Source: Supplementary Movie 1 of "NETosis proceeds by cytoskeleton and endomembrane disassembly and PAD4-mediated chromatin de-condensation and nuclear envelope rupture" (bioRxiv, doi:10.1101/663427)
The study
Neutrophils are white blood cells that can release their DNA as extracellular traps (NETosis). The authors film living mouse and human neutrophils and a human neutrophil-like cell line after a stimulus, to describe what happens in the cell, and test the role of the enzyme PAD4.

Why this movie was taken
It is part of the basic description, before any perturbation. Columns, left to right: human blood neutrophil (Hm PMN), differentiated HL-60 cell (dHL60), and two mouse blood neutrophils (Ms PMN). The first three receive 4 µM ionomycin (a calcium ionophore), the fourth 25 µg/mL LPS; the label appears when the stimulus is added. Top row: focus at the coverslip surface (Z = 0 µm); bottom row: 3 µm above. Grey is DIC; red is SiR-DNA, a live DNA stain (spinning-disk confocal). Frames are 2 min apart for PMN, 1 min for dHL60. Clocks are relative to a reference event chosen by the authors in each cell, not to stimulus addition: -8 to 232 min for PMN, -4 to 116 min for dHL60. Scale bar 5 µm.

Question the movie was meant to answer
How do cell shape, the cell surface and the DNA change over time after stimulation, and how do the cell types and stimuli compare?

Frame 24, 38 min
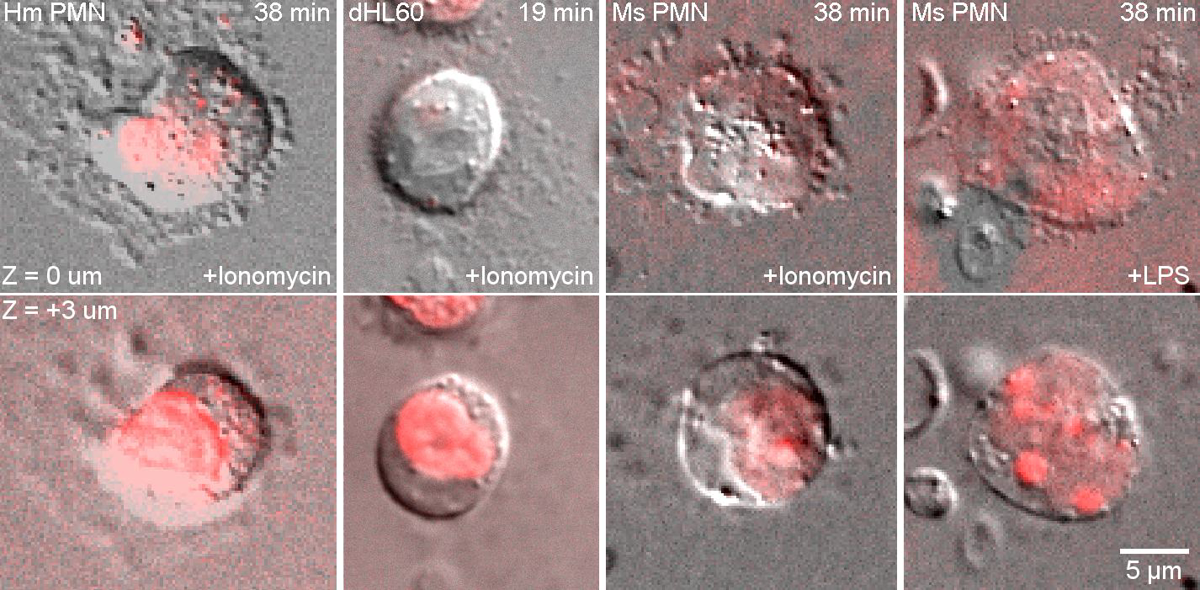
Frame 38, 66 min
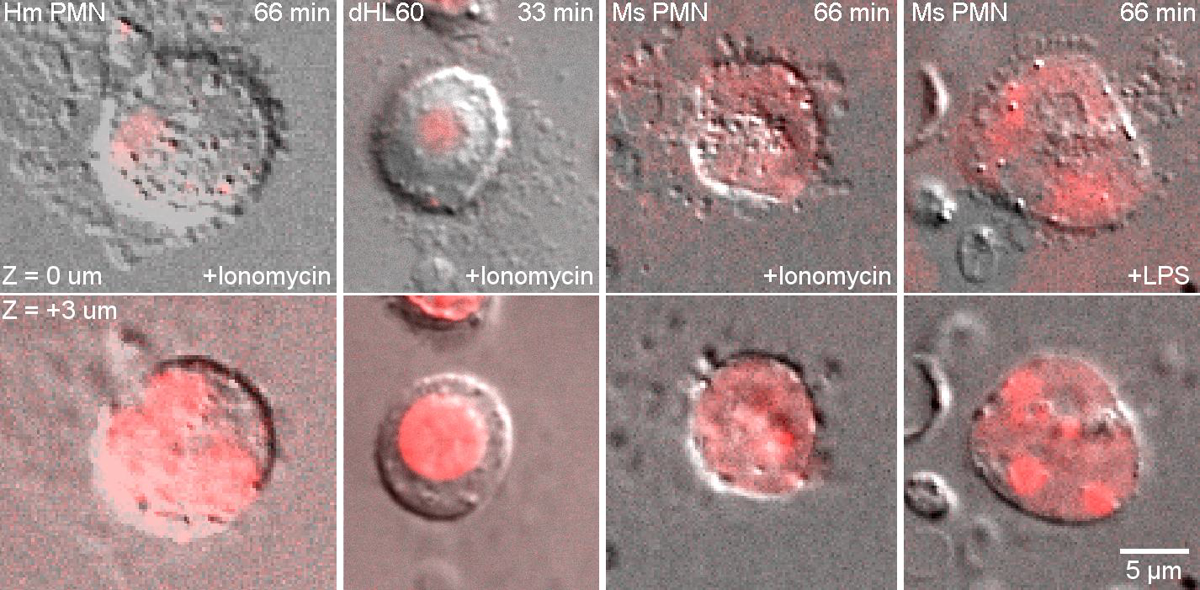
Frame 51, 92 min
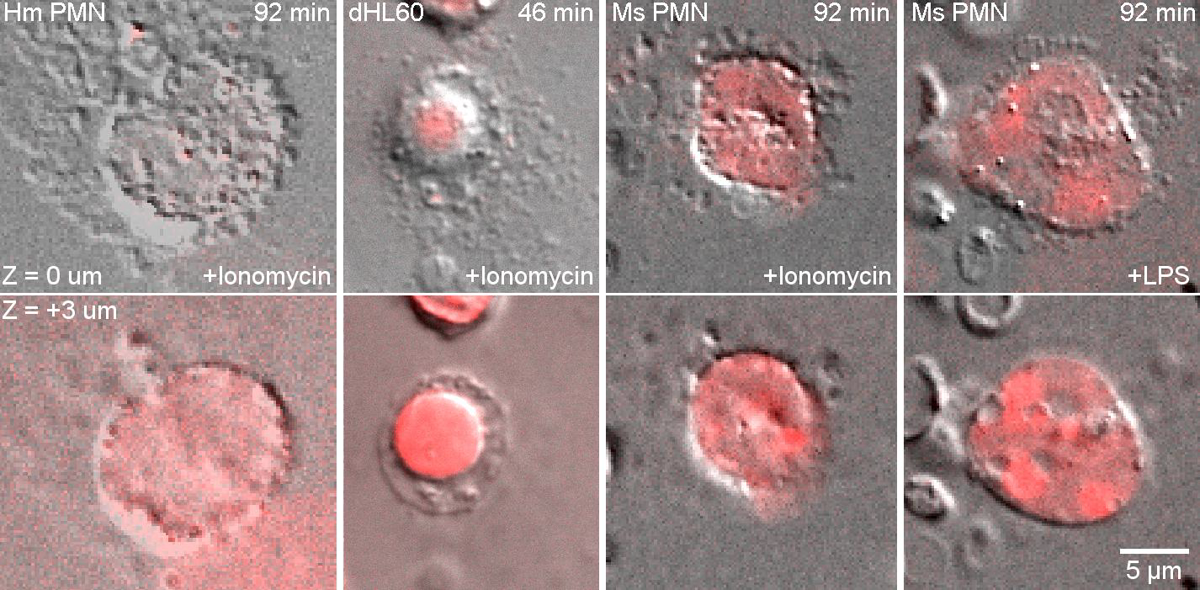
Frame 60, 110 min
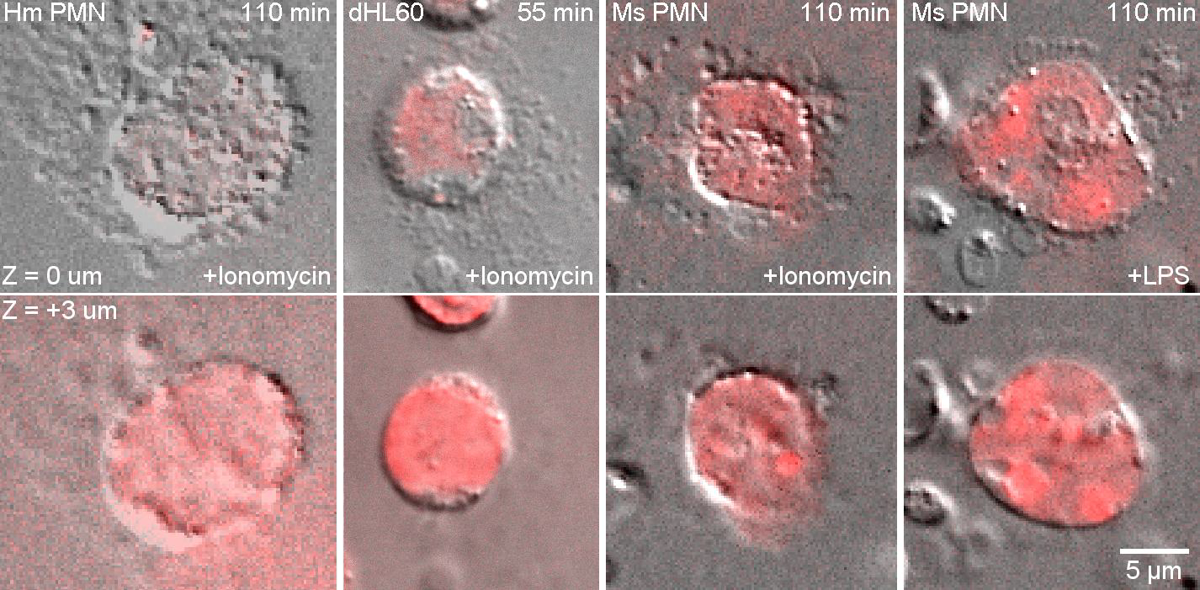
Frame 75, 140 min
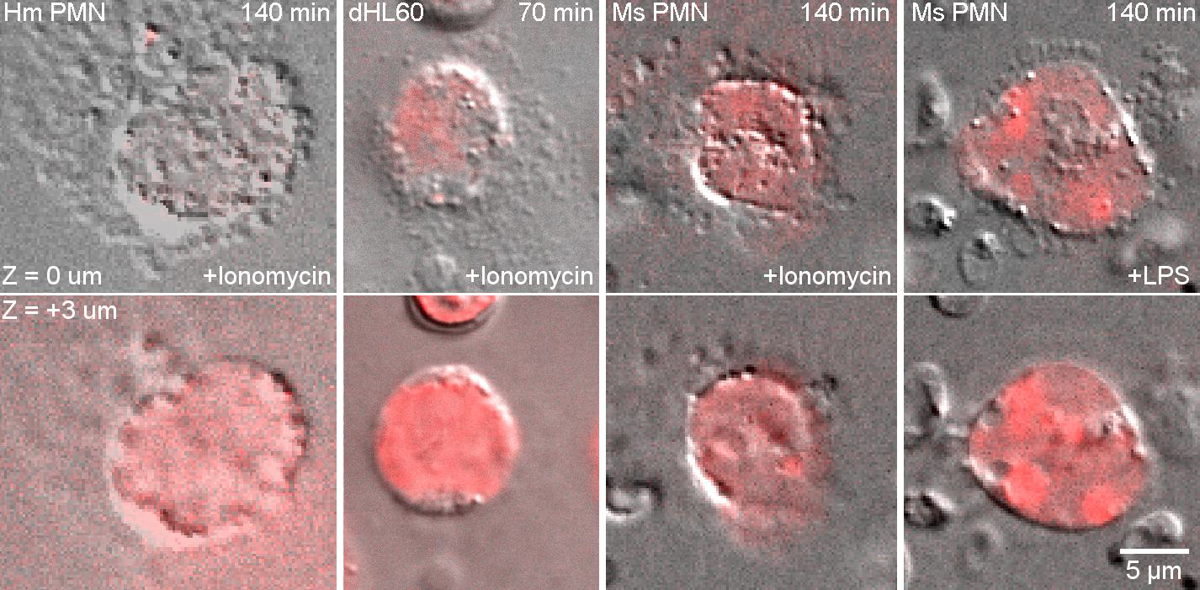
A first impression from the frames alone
The two barriers may fail in opposite order in different cells: cytoplasm seems to leak before nuclear failure in dHL60, but after DNA expansion in the mouse cell. Seen: the dHL60 cell body becomes an optically faint ghost around an intact, slightly brighter spherical nucleus at about 40-42 min. The nucleus fails only at 54-55 min, when DNA fills the ghost within a minute and DIC relief returns. In the ionomycin-treated mouse cell, nuclear relief is lost at 18-20 min, and the body narrows and loses clear cytoplasm only at 56-58 min. Inference: relief is lost when protein leaks out and the cytoplasm becomes index-matched to the medium; it returns when chromatin refills the space. If so, the order of the barriers is not fixed, and loss of cytosolic crowding or a change in ions might itself help trigger nuclear swelling in dHL60. One cell each, with no membrane marker.

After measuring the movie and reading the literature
Cell leakage can precede or follow nuclear rupture
During NETosis a white blood cell can start to leak its contents either before or after its nucleus bursts, which the authors had already counted, plotted and stated.

What could not be tested comes first: no membrane or cytosol marker was imaged in these two cells, and the paper's plots do not pair leak and nuclear rupture cell by cell. Why the order differs is therefore unknown.

The observation holds. In the dHL60 cell the edge loses 29% of its DIC contrast in a single one-minute step at 40-41 min, and 21% in the plane below, with a flat background, so it is not a focus slip. DNA fills the ghost 14 min later (6151 to 12084 px). In the ionomycin-treated mouse cell, DNA spreads at 18-20 min (3082 to 7493 px) and edge contrast drops only at 56-58 min. That late step is weak and may include tearing. A second wild-type mouse cell, in Movie 16, shows the same order far more clearly: DNA at 18-20 min, contrast down by a quarter or more at 44-46 min.

Reading the drop as leakage is inferred here but shown in other cells of the paper, where it coincides with 10 kDa dextran entry and with escape of soluble proteins.

The finding belongs to the source paper. Movie 3 is this dHL60 cell with arrows at the leak. Figure 1H gives mean leak and DNA-release times of 47 and 61 min in dHL60, 82 and 61 in mouse and 118 and 23 in human neutrophils. The Discussion says leakage 'could occur before or after nuclear rupture'. Only the model figure shows one order.

The order is not a rule of cell type. Of four dHL60 examples whose order I could read, two leak first (Movies 1 and 15) and two release DNA first (Figures 4D and 6D). One LPS-treated mouse cell leaks first. The plotted scores also need care: in Figure 3H-I fewer dHL60 controls are scored as leaking than complete NETosis, although the text says all such cells leaked. DIC scoring probably misses leaks.

The idea that leakage triggers rupture gains no clear support. In this one cell the nuclear mask dips 2-9% at the leak and partly recovers, never exceeding its earlier size before rupture. PAD4-edited dHL60 cells mostly leak but rarely release DNA, as do PAD4-knockout mouse cells, so leakage alone is not sufficient. A hastening effect in some dHL60 cells stays untested.

The nearest other paper opened, Neubert 2018, reports lamin tearing before membrane rupture in human cells. The published version of the source could not be opened.

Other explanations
(1) Leak is a main trigger of nuclear swelling/rupture. Not directly tested (needs imposed leak). Against: nucleus does not exceed its pre-leak size in the 13 min before rupture (1 cell); PAD4-edited dHL60 leak in roughly 80% but release DNA in roughly 20% (Fig 7G, by eye), and Padi4 KO mouse cells about 97% vs 8% (Fig 5C, by eye), so leak is not sufficient; in dHL60 controls DNA release (about 87-91%) exceeds leak (about 35-50%) (Fig 3H-I), so not obviously necessary, with the scoring caveat. For: partial re-expansion after the dip in this cell, within mask uncertainty. 0.05.
(2) Focus or display artefact of the dHL60 step: same frame in both planes, flat background. 0.02.
(3) Mouse cell had already leaked at 4-18 min when it looked faint: a similar faint mouse cell excludes 10 kDa dextran (Fig S2F, 40 min, LPS), and Movie 16 WT shows a clear late step. No marker in this cell. 0.12.
(4) Mouse event at 56-58 min is membrane tearing with DNA escape, not a small-pore leak (DNA bulge from f34-35). 0.3; order unchanged.

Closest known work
Nearest opened: the source preprint 10.1101/663427 itself: same cell, same event, order stated and plotted. Left over: only wording the cell-type difference and the untested trigger idea. PMC6138659, Neubert 2018 (opened by keyword): in human neutrophils the lamin layer tears at onset of chromatin expansion and the outer membrane ruptures later; it concerns rupture, not early leak. PMC7132277 (published version): could not be opened. PMC7502743, PMC7200749: search hits only, not opened.

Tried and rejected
Focus, display scaling and drift for the dHL60 step (rejected). Kymographs saturated in mouse and human columns. Mouse body-area mask unstable. Neighbour cell as focus control too variable (SD 15-38), not used. SiR integrated intensity dropped: about half the nuclear mask is clipped. My earlier statement that the nucleus shrinks 5% and then holds steady is withdrawn: the dip depends on threshold and partly recovers. My earlier use of the Movie 16 KO cell as evidence of leak without rupture is withdrawn: it shows no sharp DIC step. My earlier 'neither necessary nor sufficient' is narrowed, because the percentages are unpaired and leak scoring looks incomplete.

